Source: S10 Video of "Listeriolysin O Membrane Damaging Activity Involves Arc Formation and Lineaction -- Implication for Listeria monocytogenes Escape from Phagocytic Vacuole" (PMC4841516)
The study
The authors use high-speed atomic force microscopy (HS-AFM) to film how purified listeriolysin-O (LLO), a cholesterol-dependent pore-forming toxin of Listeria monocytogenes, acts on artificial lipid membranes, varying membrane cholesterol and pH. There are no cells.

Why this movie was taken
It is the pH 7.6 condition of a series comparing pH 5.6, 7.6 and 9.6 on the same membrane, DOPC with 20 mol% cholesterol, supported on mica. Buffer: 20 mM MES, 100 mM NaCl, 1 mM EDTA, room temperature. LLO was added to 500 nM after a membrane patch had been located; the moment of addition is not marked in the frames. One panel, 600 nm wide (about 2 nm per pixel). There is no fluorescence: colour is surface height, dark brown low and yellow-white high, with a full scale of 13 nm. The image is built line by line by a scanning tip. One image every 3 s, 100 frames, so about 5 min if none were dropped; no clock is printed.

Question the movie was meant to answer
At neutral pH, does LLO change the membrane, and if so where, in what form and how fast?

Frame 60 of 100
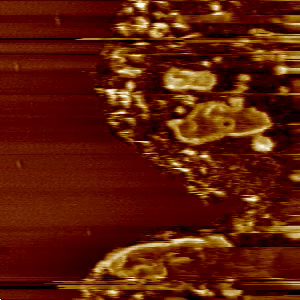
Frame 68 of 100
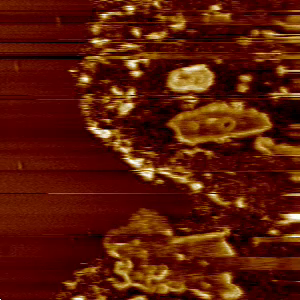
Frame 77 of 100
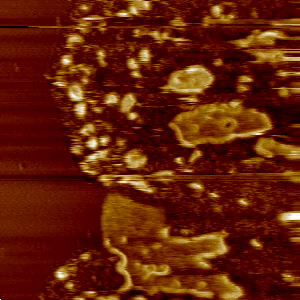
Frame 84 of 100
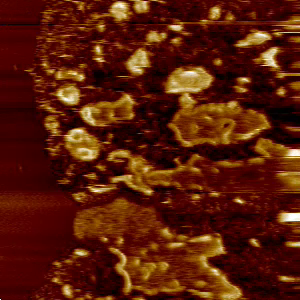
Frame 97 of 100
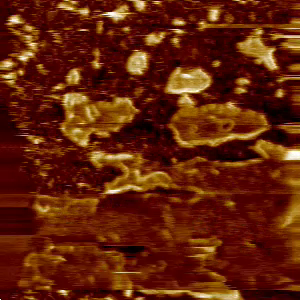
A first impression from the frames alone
Two kinds of front work side by side: a ragged dissolving edge and a smooth advancing sheet without a rim. The raised sheet meets the parent bilayer along a sharp, smooth boundary with no bright ridge and, along much of its length, no low gap. A few tens of nanometres away the main front is ragged, speckled and leaves low ground. The sheet's edge first spreads, then nearly stalls, then advances again as a narrowing tip. Its interior is level and finely streaked, unlike the ridge-lined island. I infer a distinct state of membrane rather than debris: dense mobile LLO or prepores converting bilayer in place, or an extra lipid layer spreading on top. These alternatives differ in whether bilayer persists underneath.

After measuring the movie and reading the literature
A smooth raised sheet advances beside ragged dissolution
In one movie, while the toxin eats one edge of a lipid membrane into ragged speckles, a single smooth raised sheet beside it creeps into the remaining membrane at about the same speed, lasts about 90 seconds and vanishes within one or two frames; whether the sheet is displaced lipid or a coat of toxin was not tested and cannot be told from height alone.

What the sheet is made of is untested, and this is one event in the only pH 7.6 movie; none of five other movies shows both fronts together.

LLO at pH 7.6 strips this bilayer from its edges, leaving speckled low ground. From about frame 66 a second kind of edge appears. A level sheet emerges above a ridge-lined plateau at the bottom of the field and extends left into remaining bilayer.

The pixels bear this out. On shared scan lines the sheet is higher than adjacent parent in 15 of 15 frames, by about 2.5 display nm, rising within about 10 nm; against more distant parent the difference is only 0.8-1.9. Its edge is straight to about half a pixel where the main front scatters by one to ten. The membrane just ahead is undisturbed, whereas the same profiling detects a trench where the sheet faces cleared ground. There is a faint lip but no toxin-sized ridge. The front pauses at frames 69-74 and 88-91 and otherwise moves at 2.1-2.6 nm/s, close to the ragged front at 1.7-1.95 nm/s. Its ground-facing edges recede at only 0.3-0.5 nm/s. Frame 97 is disturbed, and frame 98 shows speckled ground there while the ridged plateau survives.

The rest is inference. The sheet is lower than neighbouring ridges, by a ratio of about 0.4 or, with distant parent, 0.14-0.35. With the paper's ridge heights this spans roughly 1-4 nm: compatible with a lipid layer, below standing toxin, but not decisive. Suilysin is known to eject lipid that settles as plateaus on the membrane. A sliding lipid layer, perhaps toxin-decorated, is my first choice at about 40%. Against it, the interior is rough and streaked, and cleared ground rather than parent appears after the loss. Mobile toxin on bilayer follows at 30%: the interior does not persist between frames, as with mobile prepores. A toxin layer replacing bilayer is third, prompted by S7. A tip effect is not excluded. My test of whether new sheet always replaced parent failed. The first reader's contrast with the island is half right: interiors are about level; edges differ.

The paper does not describe or plot the sheet; Fig 4a panels fall before it and after its loss, and the authors leave open where the lipid goes. This is a sound single observation and a new case of known CDC behaviours. Raw height and phase data, labelled lipid and a repeat would settle it.

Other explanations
1. Dense mobile LLO or prepores on persisting bilayer, about 30%. For: streaks, roughness and low frame-to-frame correlation resemble known mobile CDC prepores; S9 shows arcs in a raised streaky patch. Against: packed prepores stand 10-11 nm, which should be near ridge height; no arcs resolved. Fast-moving toxin could read low, so height does not exclude this.

2. Toxin layer on mica after bilayer loss, as the authors' reading of S7 implies, about 15%. For: S7 has a similar rimless step of 1.9; LLO on mica in S6 rises from below to slightly above bilayer; cleared ground after the loss fits no bilayer below. Against: neighbouring cleared ground is low and speckled; texture does not persist as in S7.

3. Line-levelling, tip or display artefact, about 15%. For: streaks, line artefacts, drifting scale, sloping parent lines, disturbance at the loss. The tip may have driven the sheet. Against: the same-line sign in 15 of 15 frames, edges traced on three sides, and a smooth course over about 30 frames.

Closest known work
Nearest: PMC4381977 (suilysin AFM, passages opened). Same: mobile prepores as streaks, and ejected lipid collapsing into plateaus of new lipid layer on the membrane. Differs: slow imaging, DTT-triggered insertion, another toxin, lipid and pH; no sheet edge timed beside a dissolving edge in the passages read. Left as new: one timed smooth front, with slow ground-facing edges and sudden loss, next to LLO dissolution at pH 7.6.

PMC4841516 (source, opened): edge dissolution and the raised front in S7/Fig 3a; the sheet is not described.

PMC9884259 (streptolysin O HS-AFM, passages opened): prepores 10-12 nm, pores 6-8 nm; cites lipid ejection by suilysin and LLO; no sheet in the passages read.

PMC5064453 and PMC7232533 (Cyt2Aa2; search openings only, not opened): a different toxin family on lipid bilayers.

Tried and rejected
An automatic mask of the sheet failed in most frames; its areas, edge positions and gained/lost-pixel counts (which would have put only 1405 of 7444 gained pixels on parent-like membrane) were discarded as unreliable, and seeded edge tracking was used instead. My first island crop missed the island interior and was replaced in a check. Absolute calibration was rejected because the scale drifts and the S6 bilayer step reads 1.4. Ordinary bilayer made to look high by line levelling is unlikely, since parent on the same lines is lower in 15 of 15 frames. Growth of area and lipid conservation were not measured.

